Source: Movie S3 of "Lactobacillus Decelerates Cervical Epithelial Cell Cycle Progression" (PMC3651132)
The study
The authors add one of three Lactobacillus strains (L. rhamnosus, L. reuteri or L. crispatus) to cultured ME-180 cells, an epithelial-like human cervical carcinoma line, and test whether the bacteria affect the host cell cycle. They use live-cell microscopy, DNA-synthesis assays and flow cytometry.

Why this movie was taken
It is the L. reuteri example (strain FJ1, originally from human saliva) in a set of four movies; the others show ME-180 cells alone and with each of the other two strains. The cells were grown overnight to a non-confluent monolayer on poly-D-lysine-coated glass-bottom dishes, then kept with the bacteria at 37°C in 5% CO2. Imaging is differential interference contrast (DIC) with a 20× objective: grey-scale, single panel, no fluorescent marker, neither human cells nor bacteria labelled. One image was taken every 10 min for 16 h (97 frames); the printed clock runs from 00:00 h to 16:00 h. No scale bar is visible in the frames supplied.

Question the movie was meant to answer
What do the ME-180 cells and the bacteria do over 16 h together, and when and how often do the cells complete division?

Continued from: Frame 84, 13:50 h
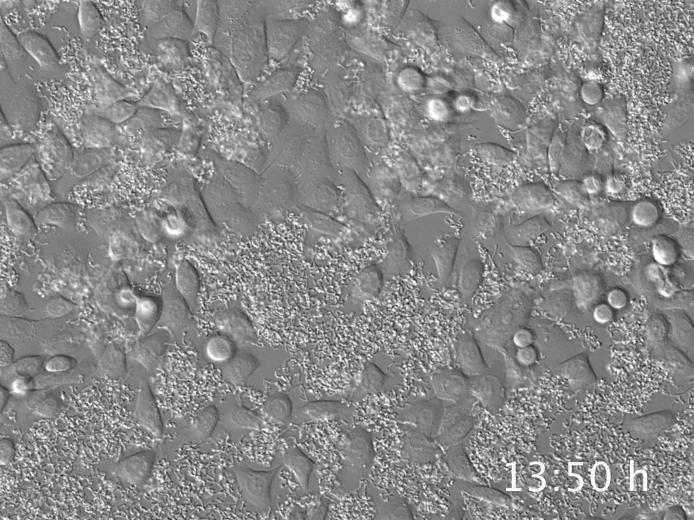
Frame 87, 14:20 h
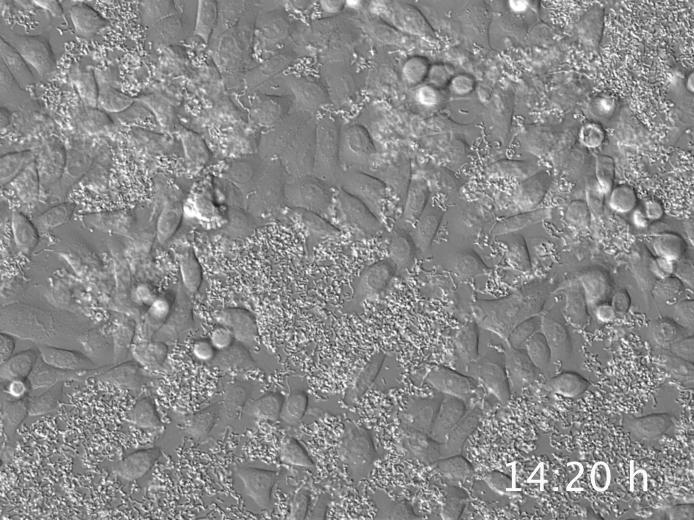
ME-180 cells are still completing mitosis past fourteen hours. The sphere beside the central bacterial patch, first round at 13:20, is two bodies by 14:00, about 40 minutes later, and its daughters remain round at 14:20. The right-edge sphere that formed by 13:30 is replaced by 14:20 by two similar, daughter-sized bodies, one bright and perched, so it probably divided after about 50 minutes. The full-sized sphere now beside them is best read as the attached neighbour, which has just rounded, rather than as part of an uneven division.

Re-adhesion works but differs between sisters: one lower-right pair flattens by 14:00 and shows nuclei by 14:20, whereas in the pair beside it one daughter becomes ovoid and its sister stays bright and round.

One bright cell in the upper island probably is dying or detaching. It becomes irregular by 14:00, then ragged and coarsely grainy with a dark cleft by 14:20. Adhering bacteria could explain some of that texture, and nearby cells remain spread, so I see no wider damage. Bacterial cover shows no clear net change.

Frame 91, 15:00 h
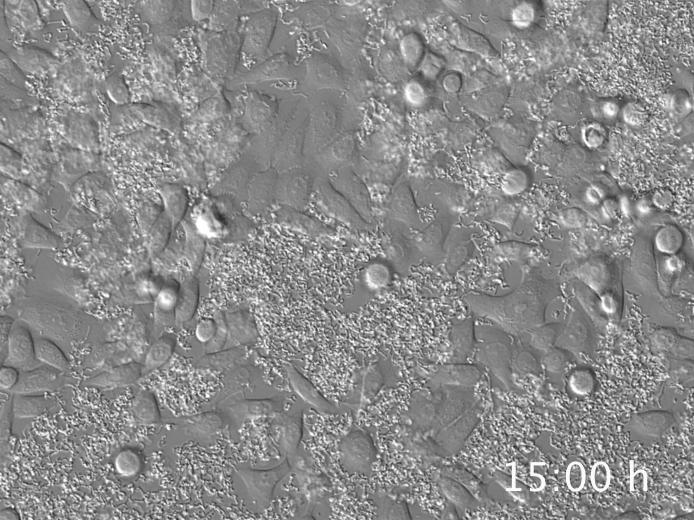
ME-180 cells are entering mitosis as another cohort near fifteen hours, and at least one division is finishing. Flat or spindle-shaped attached cells withdraw and become spheres: one at lower left by 14:40, then by about 14:50 one beside the central bacterial patch, one at lower right and one in the right-hand group. All are still single, but none has been round longer than the usual 20-40 minutes, so they are not overdue. A right-hand sphere that was round at 14:20 becomes lobed by 14:50 and appears as two bodies at 15:00, consistent with cytokinesis and confirming that the neighbour which rounded beside the earlier pair was itself mitotic.

Re-adhesion continues: one daughter from the 14:00 division flattens by 14:40 and its sister is becoming ovoid. Farther along the right edge another cell is a smooth, full-sized sphere by 14:50, probably in mitosis.

The ragged upper-island cell shrinks to a compact bright mass without spreading, which supports death, while its neighbours stay attached. Bacterial cover shows no clear net change.

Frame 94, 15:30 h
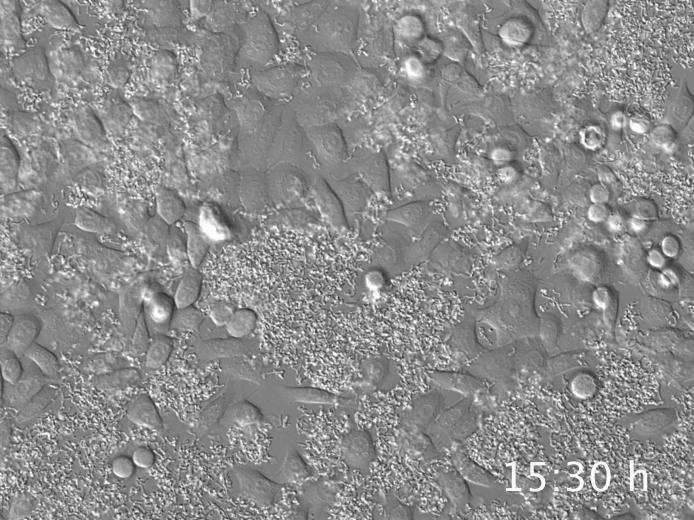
ME-180 cells of the fifteen-hour cohort are now completing mitosis: three spheres cleave by about 15:20. The lower-left cell splits about 40 minutes after it was first seen round, and its equal daughters have moved apart by 15:30. A right-hand cell beside bacteria becomes two bright bodies about 30 minutes after rounding, and the full-sized right-edge sphere divides into two, confirming that it was mitotic. Cytokinesis thus keeps its usual pace late in co-culture, and the case against a complete, immediate G1/S block grows slightly.

The lobed right-hand cell resolves into two smooth, matched spheres, supporting the 15:00 reading of cytokinesis. Beside the central bacterial patch, the sphere drops to roughly half its volume by 15:20 and has a bright grainy body against it by 15:30. That size suits one daughter in focus and its sister perched among bacteria, so cleavage is likelier than blebbing. The lower-right sphere stays undivided after about 40 minutes, not clearly delayed.

New entry is uncertain: a left-island cell draws in but may only be loosening its adhesion, and the sphere near the top has been round throughout the interval rather than newly rounded. The ragged upper-island cell still does not spread. Bacterial cover shows no clear net change.

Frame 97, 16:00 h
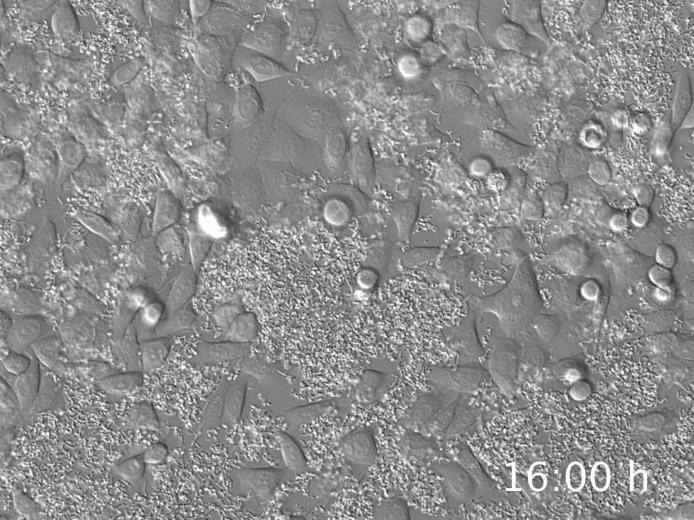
ME-180 cells are still entering and completing mitosis as the 16 h record ends. The lower-right sphere cleaves by 15:50, roughly an hour after rounding: slower than most here, but not arrested. A spindle-shaped upper-island cell becomes ovoid at 15:40 and a sphere by 15:50, probably beginning mitosis. The round cell near the top spreads as a single cell with its nucleus visible by 16:00, so its long rounding did not end in division.

Re-adhesion remains uneven. The lower-left daughters and the matched right-hand pair flatten, while the right-edge bodies stay round. Of the two bodies beside bacteria, one is smooth and the other grainy, with blebs or attached rods. The small sphere at the central patch stays daughter-sized beside its grainy companion, so it probably divided, though a spread sister never appears. The ragged upper-island cell still looks dead or dying, the pitted right-hand cell remains round, and the upper-island cell that rounded about 03:00 is still round and undivided after 13 hours.

Bacterial cover shows no clear net change. Dense *L. reuteri* has therefore not visibly stopped division or caused widespread host damage, but a partial G1/S slowdown would need comparison with ME-180 cells alone and DNA-synthesis data.

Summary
ME-180 cells crawl, spread and divide on glass shared with *L. reuteri*. To divide, an attached cell rounds up, cleaves into two, and the daughters flatten again. At 00:00 most cells are flat and the bacteria are sparse. Densely textured, mostly bacterial area rises from about 7% of the field to 33% at 03:00 and 48% at 06:00, probably mainly by growth, then stays near 50%. Crawling cells scatter a bacterial heap from about 06:00, and by 10:40 a host sheet occupies nearly bacteria-free glass beside a dense bacterial mat.

The host cells complete divisions from the first hour to 15:50. Rounding to cleavage usually takes 20-50 minutes, but several cells need 80-100 minutes, mainly among divisions finishing between about 06:00 and 11:20. One very large cell forms two halves at 03:30 whose boundary is lost by 04:50, a possible failed cytokinesis. Daughters flatten in about 20-40 minutes early on, but some take over an hour later. Several cells round and re-spread undivided. One upper-island cell stays round from about 03:00 to the end, a pitted right-hand cell from about 09:00, and another upper-island cell becomes ragged at 14:20 and probably dies. Most host cells remain attached at 16:00.

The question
The movie answers most of this. *L. reuteri* becomes dense by about 06:00 while ME-180 cells keep completing division throughout: for example at 00:10, 02:00, 06:20, 08:50, 11:30, 12:30, 14:00, 15:20 and 15:50. Entry into mitosis and cytokinesis therefore persist. Late divisions argue against a complete, immediate G1/S block if S plus G2 lasts about ten hours. However, S, G2 and M together can approach 15 h in untreated HeLa cells (PMC4202296), so only the last few divisions would then count.

"How often" has a rough answer. An automatic search finds 44 candidate divisions here (6, 10, 15 and 12 in successive 4 h blocks, one more in the last frame) and 45 in the movie of ME-180 cells alone (8, 11, 14 and 10, with two more in its last frame). Median time from sphere to cleavage is about 35 and 30 minutes. The search makes misses and false hits, its hits in the cells-alone movie were not checked by eye, and starting cell numbers were not matched. It shows no large loss of division, but cannot exclude a partial G1/S slowdown; DNA-synthesis data are needed.

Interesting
1. Bacterial cover plateaus after about 06:00-07:00. Acidification or sugar depletion could have slowed growth, but DIC cannot measure layered or floating bacteria. I am fairly sure of the cover, unsure of growth. Plate counts, with pH and lactate readings over time, would test it.

2. Some daughters re-adhere slowly late in the movie: one from the 11:30 division settles only by 13:20, and an upper-island pair from about 11:10 is still rounded near the end. Acidic medium, bacteria on the substrate, crowding or natural variation could explain this. I am moderately sure of the delay, not its cause. Timing many pairs with and without bacteria, in buffered and acidified medium, would separate these.

3. Rounding often does not lead promptly to division. Some cells re-spread undivided, as in the centre by 07:00 and at the right edge by 12:40, where the nucleus is visible; others divide only after 80-100 minutes, and one stays round for 13 hours. Loss of adhesion, mitotic delay and slow death could each apply. I am fairly sure these occur, but not that bacteria cause them. Labelled histone and a cell-cycle reporter, with a bacteria-free control, would decide.

